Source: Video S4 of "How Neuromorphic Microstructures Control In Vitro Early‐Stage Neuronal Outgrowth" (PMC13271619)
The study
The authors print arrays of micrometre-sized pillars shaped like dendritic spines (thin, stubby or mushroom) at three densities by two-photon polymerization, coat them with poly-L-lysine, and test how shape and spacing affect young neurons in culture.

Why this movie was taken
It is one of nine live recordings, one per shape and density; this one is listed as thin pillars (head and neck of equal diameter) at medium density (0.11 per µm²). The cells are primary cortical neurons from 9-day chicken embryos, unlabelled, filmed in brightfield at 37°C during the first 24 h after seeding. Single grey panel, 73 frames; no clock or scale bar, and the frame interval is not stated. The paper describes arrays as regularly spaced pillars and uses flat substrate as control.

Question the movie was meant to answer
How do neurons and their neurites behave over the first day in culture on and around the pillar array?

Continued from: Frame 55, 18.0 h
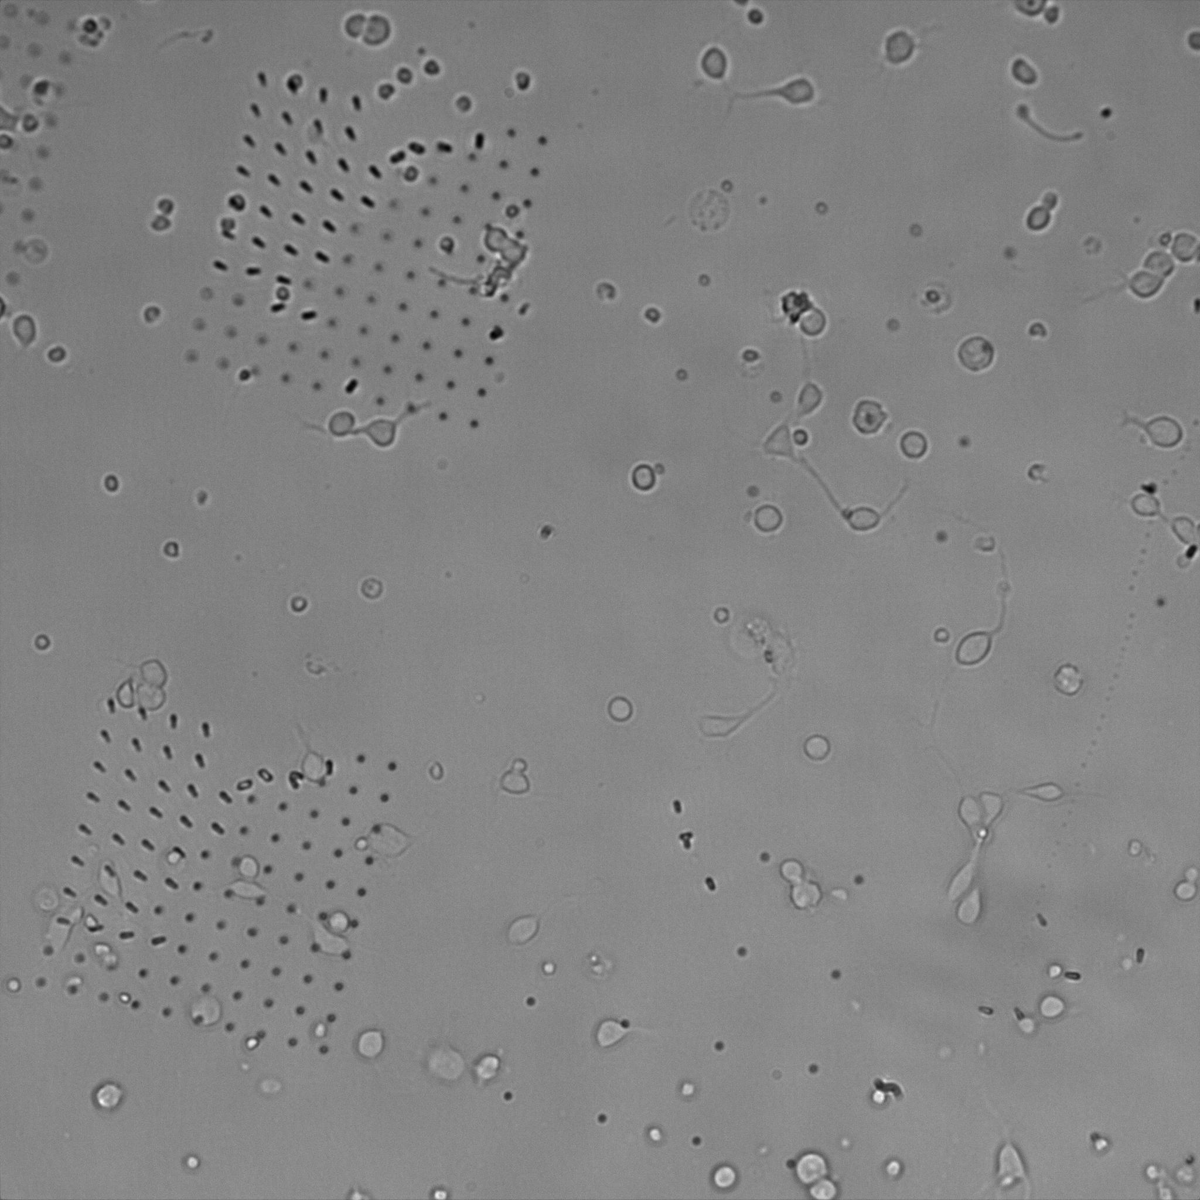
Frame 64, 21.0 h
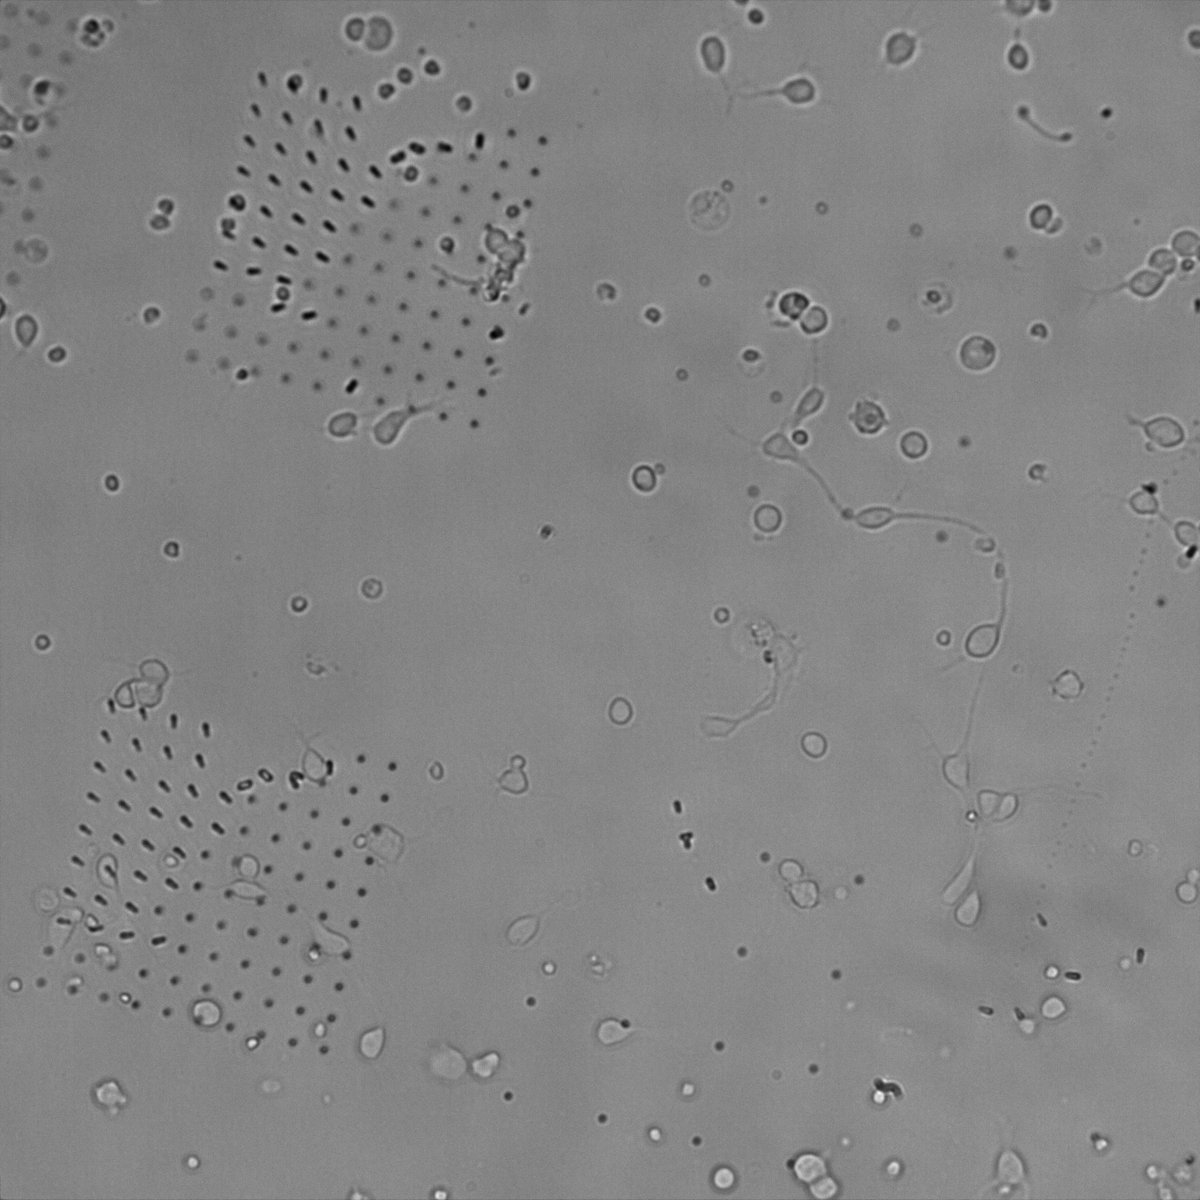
The two groups of neurons become wired together, probably by adhesion between exploring processes. By 18.7 h the parked sparse-grid neuron has a process running to the small body on the oval cell's winding neurite, which already had a faint thread reaching toward it at 18.0 h. The bridge thickens by 20.0 h while the parked neuron's older rear process thins, consistent with microtubules and cytoplasm being redirected into the loaded branch. The parked soma also elongates and is drawn about half a diameter from its pillar toward the bridge, so the pillar no longer dominates its balance of forces. The winding neurite straightens, suggesting shared tension.

In the open-substrate hub, the upper soma is drawn toward the oval cell between 20.0 and 20.7 h, now on a straight, stout link. The fourth neuron finally joins the triangular cell by 21.0 h, moving over a soma diameter in two hours and leaving a trailing process.

Below the upper patch, the paired soma loses its visible partner link and stretches toward the edge pillars, strengthening the case for an anchor there. The collapsed cell stays compact and dark, supporting death, yet its round neighbour remains tethered to the spindle cell.

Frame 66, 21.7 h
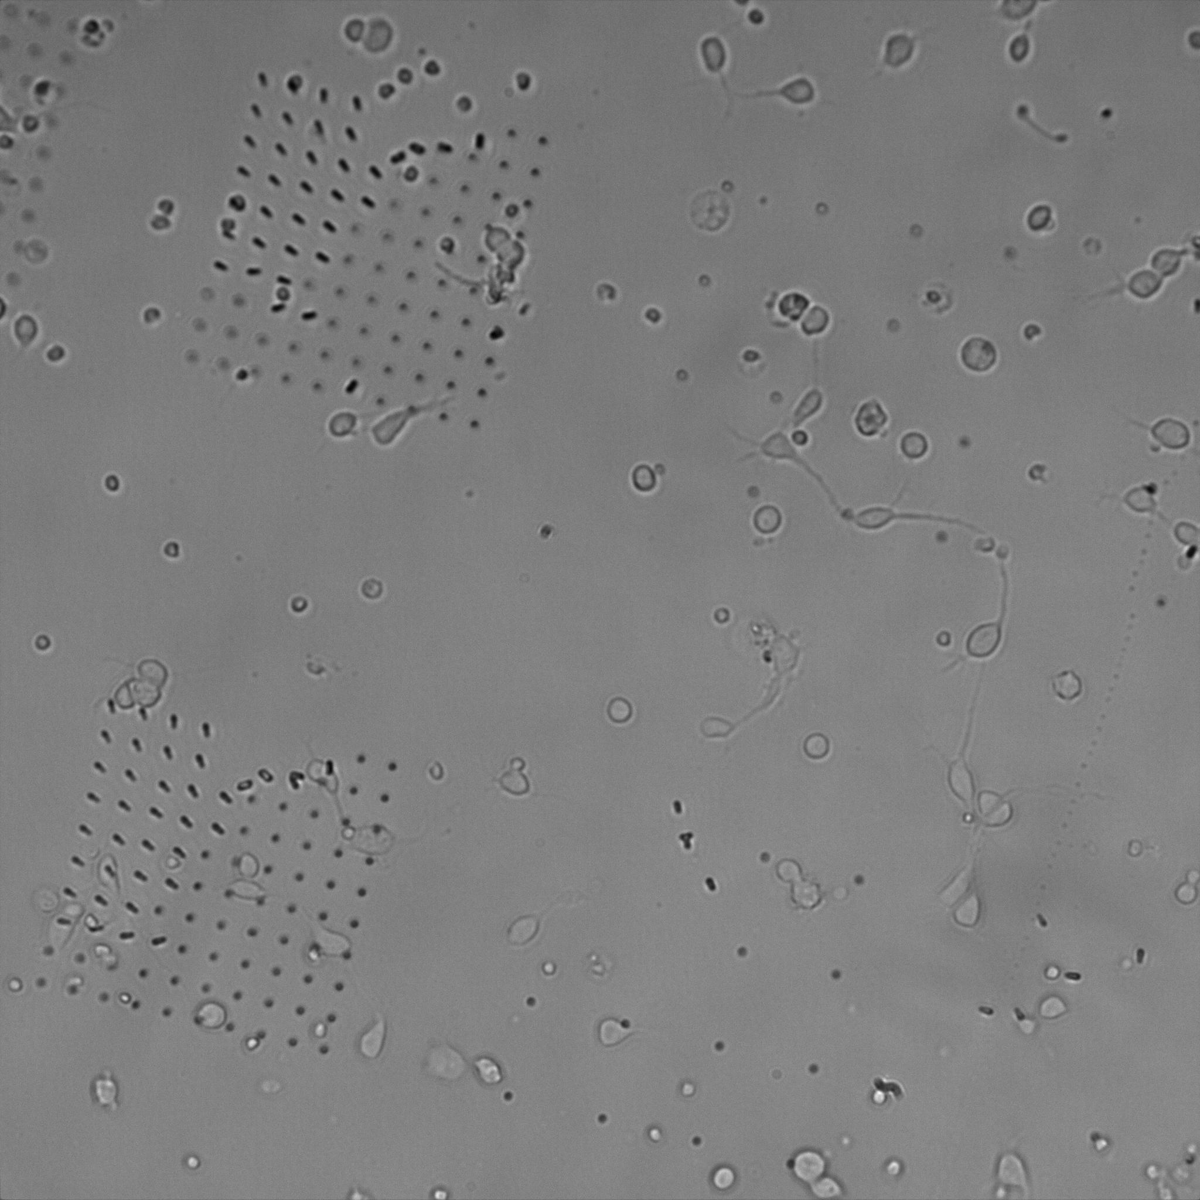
Neurons at the lower patch link up, and the main connection forms quickly. By 21.3 h the upper-edge soma has put out a straight process that was absent at 21.0 h, reaching to a pillar near the small body beside the neuron at the patch's side. By 21.7 h it meets that body and the soma has begun to slide along it. The side neuron, broad and angular at 21.3 h, draws into an oval pointing at the contact. Adhesion followed by tension fits, with pillar and neighbour both possible holds. Below the patch, the smooth neuron that had lost its neurite now stretches toward a fine process from the triangular cell inside the patch.

On the sparse grid, the swelling on the winding neurite shifts up to the bridge's end body, probably through transport or tension. The parked neuron's older rear process is clearer, so it may not be losing out to the bridge, and its triangular neighbour gains a second short process.

At the oval cell's other end, the hub's upper soma stretches into a spindle in line with its link and slips back toward the hub, suggesting pull from both sides.

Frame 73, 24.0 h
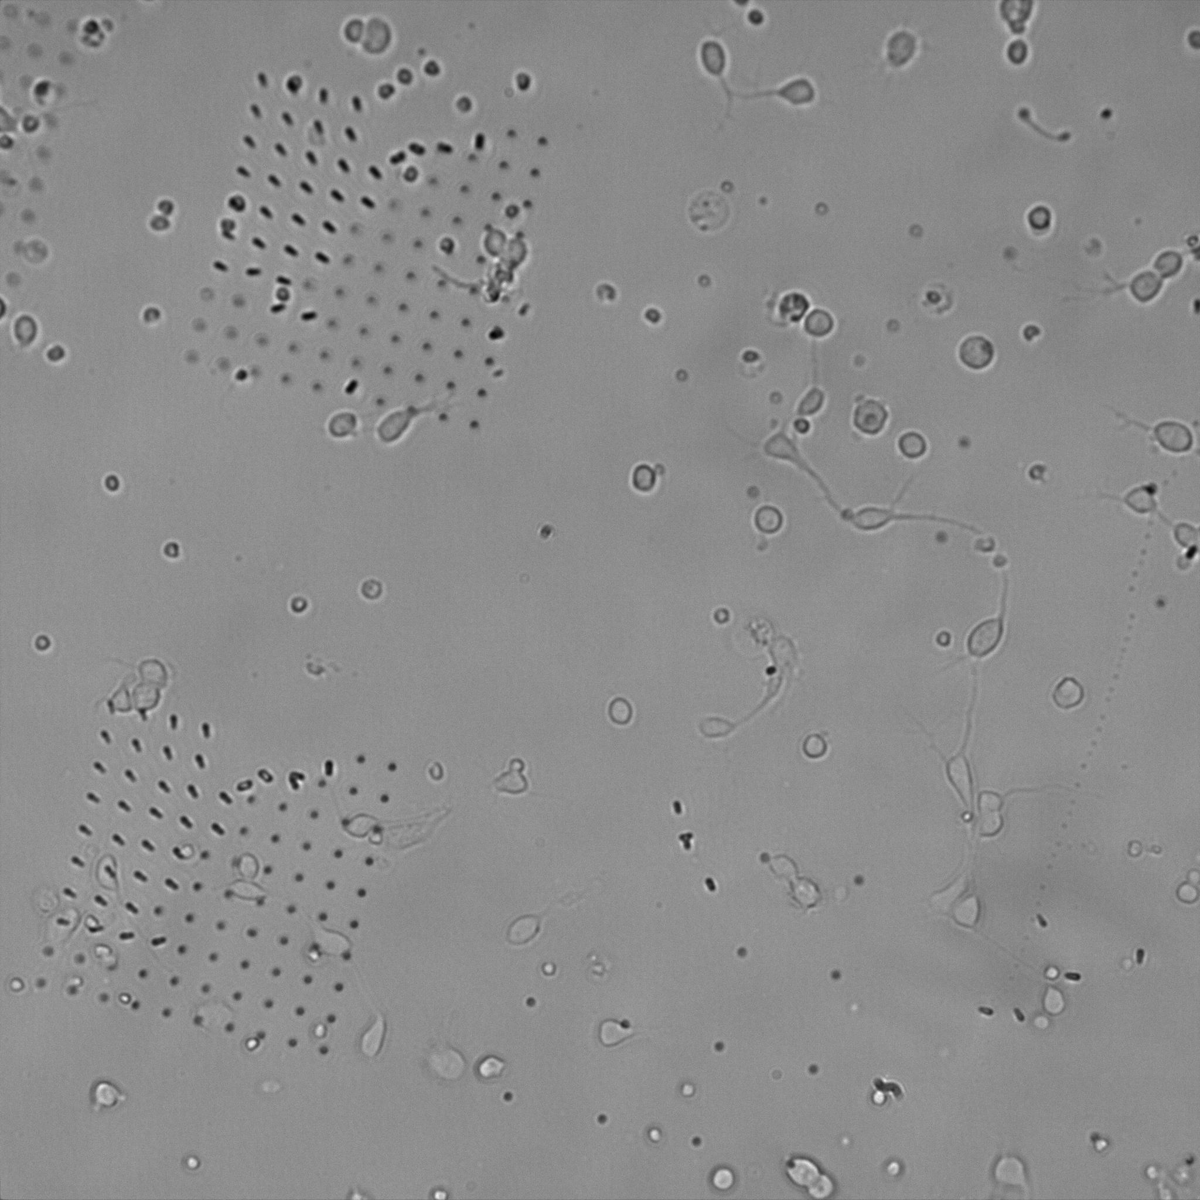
The upper-edge neuron in the lower patch moves its soma down its new process until it lies against the side neuron. It leaves the edge soon after 21.7 h, pauses, then makes a second jump between 23.7 and 24.0 h, trailing a process back toward its old site. Such stop-and-go motion suggests that the link was its own leading neurite, with actomyosin pulling the soma toward a firm hold. It ends between the neighbour and the pillar its process first touched, so either could be the anchor. The side neuron, no longer oval, spreads into a long, flat sheet beyond the patch, probably by renewed lamellipodial protrusion.

In the open-substrate hub, the lowest soma extends a thin process, visible by 23.3 h, toward a small cell on the sparse grid. That cell turns from a dome into a teardrop pointing back, consistent with early contact and tension, though the thread's end is too faint to confirm attachment. The soma beside it grows a fine side process.

The sparse-grid group keeps its bridge to the oval cell, while its spindle cell becomes compact and shifts slightly toward the round cell that anchors it. One continuous line of neurites now joins the two groups.

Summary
Dissociated chick neurons rebuild polarity by extending and retracting neurites, stabilizing some contacts and using tension, probably actomyosin-driven, to reposition their somata. At 0.0 h most are round. A three-cell chain assembles on open substrate by 1.3–2.3 h; its upper soma advances in bursts at 5.0–6.3 h, and a fourth neuron creeps in over about 20 h, some four soma diameters. On the sparse grid, two neurites meet at one pillar by 7.3 h, after which one soma moves to it, fastest at 10.3–11.3 h. It stays until 18.0 h, then shifts about half a diameter toward a new bridge. A lower-patch soma leaves its edge site and lies against a neighbour by 24.0 h. Many neurites retract, and many cells never polarize.

The oval cell above the chain sends one neurite to the chain and one, winding, to the sparse-grid group. It survives; a different, large round cell collapses at 17.7 h. By 24.0 h the oval cell visibly bridges the two groups, though membrane continuity is unproven.

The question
This movie answers it partly. Neurons polarize, retract and reconnect both on open substrate (5.7 h) and at pillars. One sparse-grid neuron settles beside a pillar (13.0 h), and a process splays among the upper patch's edge pillars (17.7 h), so pillars can plausibly anchor neurites. The opposing neurite was already at the first pillar when the soma moved, so pillar and neighbour cannot be separated. Pillars do not dictate direction: one edge cell sends a process out of the lower patch (16.3 h), and the neuron just below it first points away and later points in. Neighbours appear at least as influential.

Pillar spacing in the patches matches the medium-density stubby recording and is a third of that in the low-density ones, which supports the caption's density; the surrounding sparse grid has the low-density spacing. Pillar shape remains unsettled, some pillars look fallen, and there is no matched flat control, so effects of shape or density cannot be judged. Nor can growth-cone contact or synapses.

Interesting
1. Somata move in bursts after neurites make contact (5.0–6.3, 10.3–11.3, 15.0–15.3 and 21.7–22.3 h). This could mean loading followed by rear release, as in models of neuronal migration [PMC7490296]. Confidence is moderate. Faster imaging of actin and nuclei, with traction measurements and blebbistatin, would test it.

2. A small body present from 0.0 h becomes a meeting point: the winding neurite reaches it by 12.0 h, and a process from the parked soma by 18.7 h. A settled cell or remnant may capture neurites better than the coated surface. Confidence is low to moderate, from one site. Membrane labels and adhesive or inert beads of matching size could test this.

3. A collapsing cell condenses (17.7–18.0 h) while its round neighbour jumps about one soma diameter toward it, and the spindle cell tied to that neighbour shifts the same way. The tether is still visible at 24.0 h. Contraction in a dying cell may pull along a chain of attached neighbours. Death is likely; pulling is less certain. A caspase reporter, caspase inhibition and cutting the contact would test it.

